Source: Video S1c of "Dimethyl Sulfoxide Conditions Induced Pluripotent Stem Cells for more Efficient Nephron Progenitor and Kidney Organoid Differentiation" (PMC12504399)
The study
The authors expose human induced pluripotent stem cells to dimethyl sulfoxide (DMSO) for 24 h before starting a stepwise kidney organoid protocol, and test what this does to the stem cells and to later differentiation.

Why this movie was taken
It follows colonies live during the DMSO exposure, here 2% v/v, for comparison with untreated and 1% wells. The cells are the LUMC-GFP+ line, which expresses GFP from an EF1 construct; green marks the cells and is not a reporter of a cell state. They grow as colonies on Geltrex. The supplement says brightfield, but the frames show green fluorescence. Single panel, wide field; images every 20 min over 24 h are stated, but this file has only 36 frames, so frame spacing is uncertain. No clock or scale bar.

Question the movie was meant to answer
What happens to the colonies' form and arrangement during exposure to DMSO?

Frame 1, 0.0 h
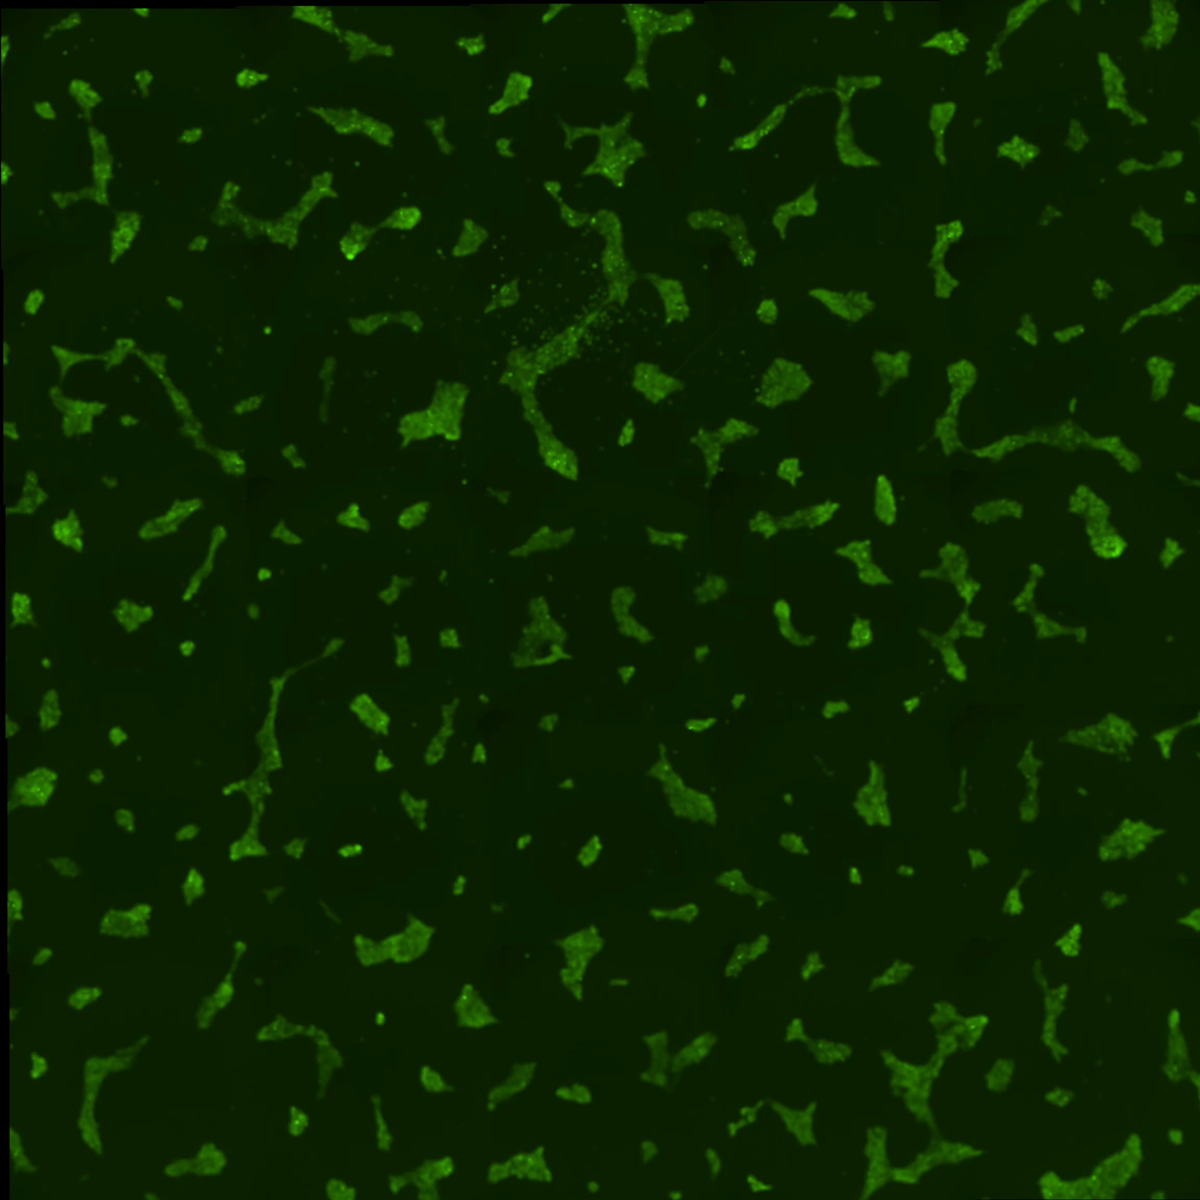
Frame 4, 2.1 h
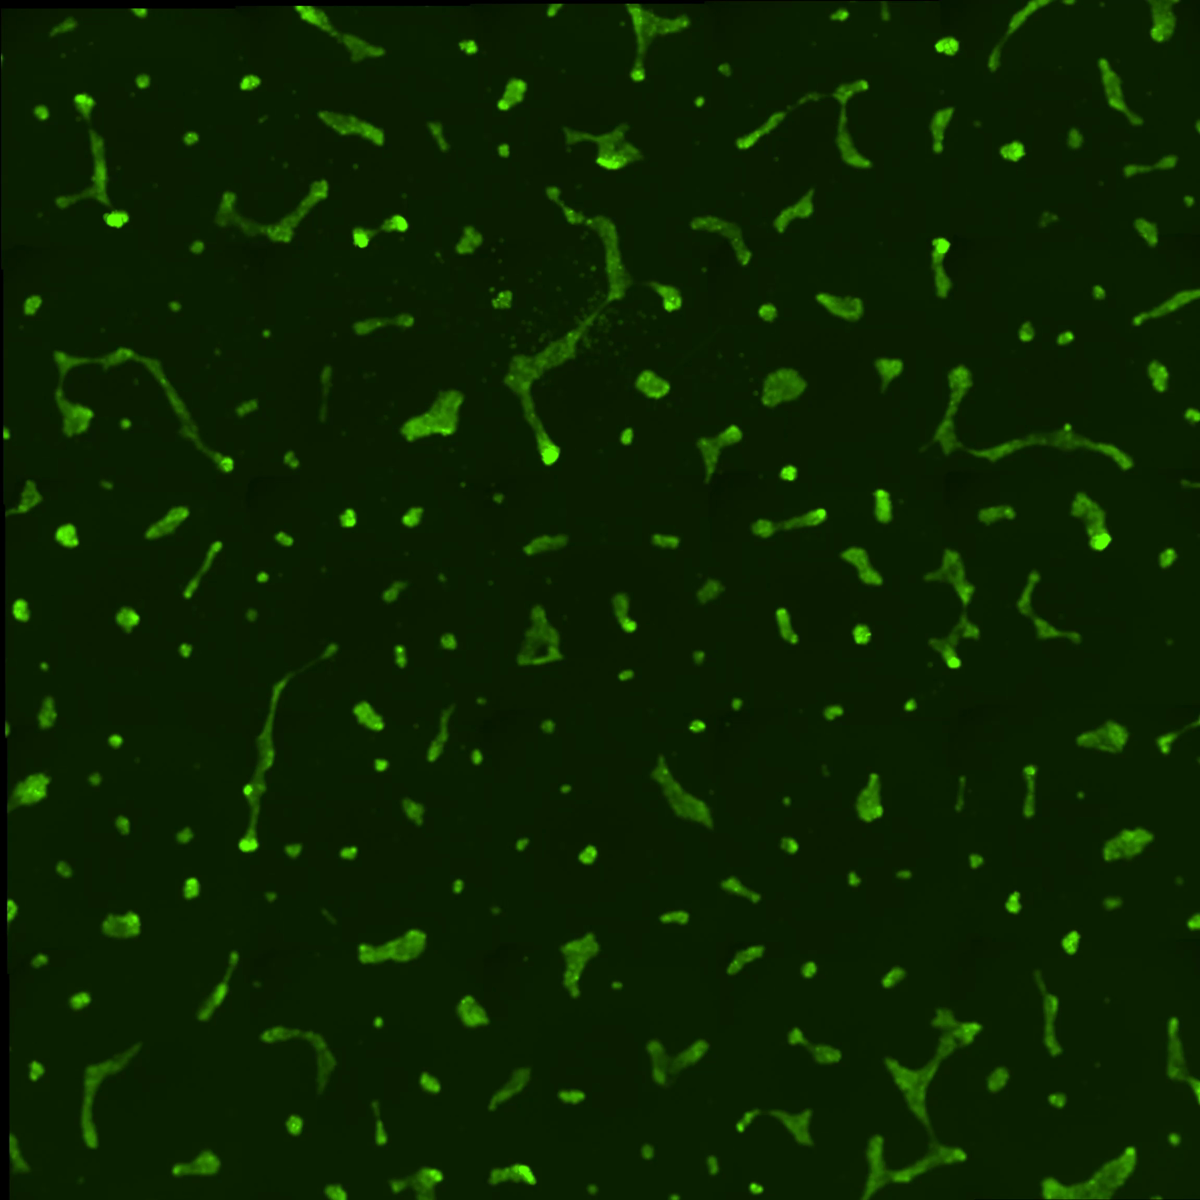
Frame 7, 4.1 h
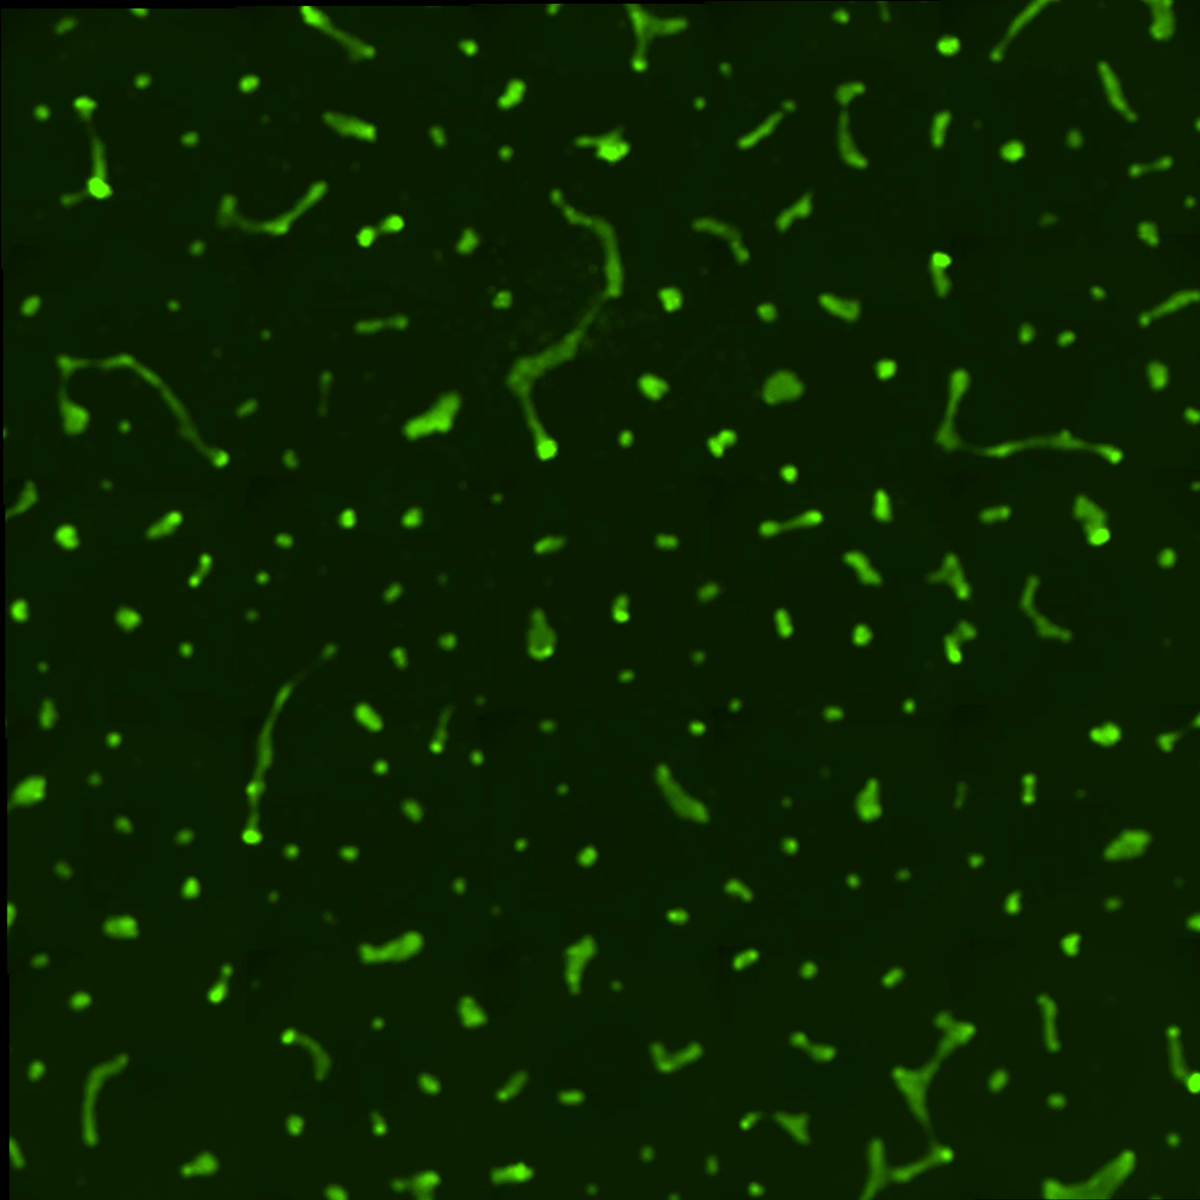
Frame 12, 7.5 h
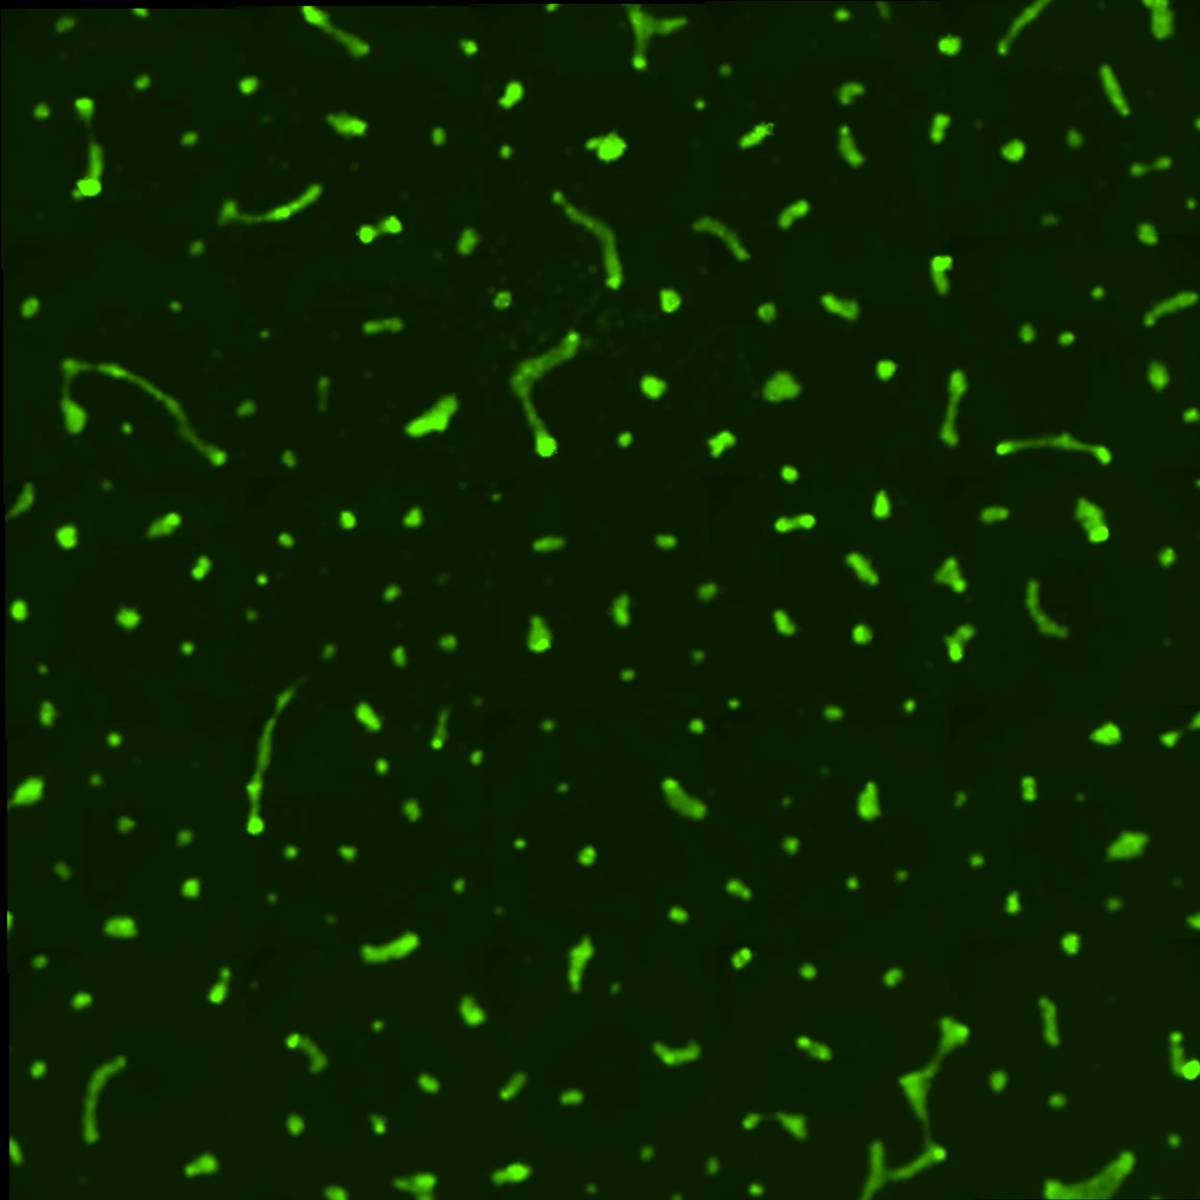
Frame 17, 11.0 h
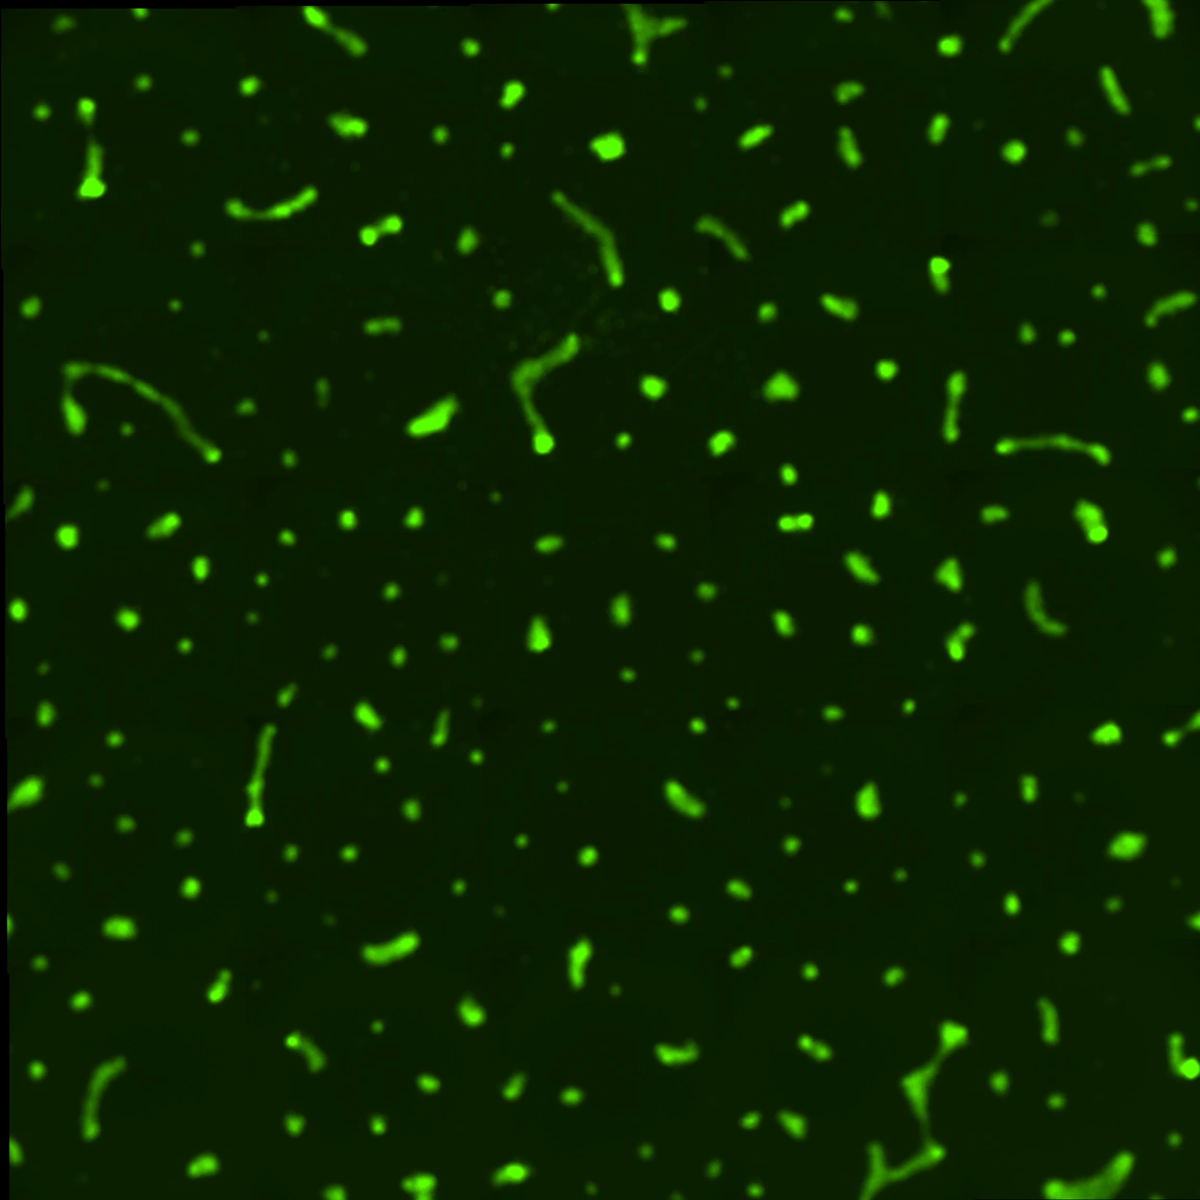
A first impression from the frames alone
Colonies contract within the first hours, then reverse to slow spreading with no visible intervention. In the frames, colonies shrink and brighten over the first 4-8 h, hold still, then from about 13-16 h many separate colonies broaden and dim within a similar window. If DMSO stays present throughout, as the protocol implies, a steady loss of adhesion should not reverse. The sequence suggests a transient contractile response followed by adaptation, such as rebuilt integrin adhesion or falling actomyosin tension; this is inference. Alternatives are ordinary growth and settling (the notes report similar relative late growth in the presumed untreated film), conditioning of the medium, evaporation, or recovery from handling. The dimming that accompanies widening is the part growth does not easily explain.

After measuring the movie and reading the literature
Stem-cell colonies shrink in DMSO, then spread again
In one well of human stem-cell colonies in 2% DMSO, the typical colony pulls in to about 60-65% of its footprint within roughly two to four hours and from about six hours widens again; the one untreated well did not contract like this, and the paper's own perimeter graph already shows the dip and rise.

What is missing comes first: there is one well per dose per imaging mode, no re-dosing or wash-out, and no adhesion or tension time course. Cause is therefore untested.

In the 2% well colonies contract and later widen. Across 157 isolated domains the median footprint falls to 0.65 by frame 6, is about 0.63 until frame 19, and reaches 0.98 at frame 36. Frames 1 and 6 are equally sharp, so the contraction is not focus. GFP per colony rises by 38% overall, so the early phase is a thickening.

The late phase needs care, because focus steps between frames 25 and 26. Blurring frame 19 to the softness of frame 36 still leaves the end median 1.49 times larger; about 150 of 173 domains are larger by more than 10%, and about 13% are not. Thinning is weaker. Between sharp frames 14 and 25 area per GFP is unchanged at 0.54, so that widening is growth. From frame 26 to 31, however, edges sharpen, area rises 33%, peak falls 13% and GFP rises about 3%: real flattening. About half of the dimming that struck the first reader can be defocus.

Dose order holds: minimum area is 0.96, 0.80 and 0.62 at 0, 1 and 2%. But ending above the minimum is as common untreated (98%) as at 2% (99%), so only the contraction and the late flattening separate DMSO from growth; at 1% the late phase is mostly growth. Brightfield movies at 1% and 2%, but not the control, show compaction and re-spreading by eye, with many rounded cells around colonies.

Times must be halved. Perimeter curves fit Fig. 2c at 20 min per frame (r 0.98-0.99) and not at 41 min in DMSO wells (0.82, 0.38). Widening starts at about 6 h. Individual minima are spread over frames 4-19, so synchrony is loose.

The paper already plots the dip and rise: Fig. 2c, N=3, about 380 um at 6 h to about 510 um at 14 h, then a plateau. The passages read describe only the 24 h endpoint; Figure S5, an endpoint by caption, was not viewed. What is left as new is the area-per-GFP analysis in one well.

Renewed adhesion or lower tension is inference, and the 24 h endpoint still shows fewer protrusions. Falling DMSO activity is not excluded. Fresh DMSO medium at 6 h under constant focus would decide: adaptation predicts no second contraction, lost activity predicts one.

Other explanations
1. Growth alone: fits most of the late widening at 1% and the f14-f25 widening at 2% (area per GFP flat); does not fit the initial contraction or the f26-f31 widening at 2% (area +33%, GFP about +3%). About 12% as the sole cause of the late phase at 2%.
2. Focus: a real artefact (step at f25-26) that exaggerates widening and accounts for up to about half of the dimming; cannot give the 1.49-fold excess after blur matching, nor widening while edges sharpen. About 3% as sole cause.
3. Handling, medium change, temperature: the one measured control dips only to 0.96. About 5%; single control well.
4. Osmotic shrinkage: DMSO is membrane-permeant and volume changes take minutes (established knowledge). About 3%.
5. Falling effective DMSO, medium conditioning, evaporation: no concentration data and no re-dosing; not excluded and not separable from adaptation here. About 20%.
6. Shedding or dying cells forming a halo: S2b and S2c show many rounded cells around re-spreading colonies, although sheets with edges are also visible; speckles occur in control S2a too. Viability cannot be read from these movies; may contribute.

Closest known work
PMC12504399 (source paper; the only paper opened): same movies and the same dip and rise as N=3 perimeter. Left as new: only the per-colony, focus-checked area and area-per-GFP measurement showing initial thickening and some late flattening at 2%, and the finding that the movie covers about 12 h. Seen only as search results, NOT opened, so leads rather than tests: PMC7584961 (DMSO on mouse embryonic stem cells), PMC5428320 (E-cadherin blocker in hiPSC colonies; focal adhesions diminished then restored), PMC6802214 (cornerstone focal adhesions in hPSC colonies), PMC8538399 (hyperosmotic stress in hiPSC). Six searches returned no other time-resolved report of compaction and re-spreading in DMSO; this is limited and does not show absence.

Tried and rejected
Focus as sole cause. Growth as sole cause at 2%, not rejected for 1%. Mislabelled treatment (field match by eye). 41 min spacing. Repeated frames: none. Bleaching: GFP rises. Dropped as evidence: the '99% of colonies end above their minimum' count, because the control gives 98%; and thinning between sharp frames, because area per GFP is 0.54 at both f14 and f25. Not done: re-compaction between 12 and 24 h (figure too coarse), brightfield measurement, viewing Figure S5, replicate wells.

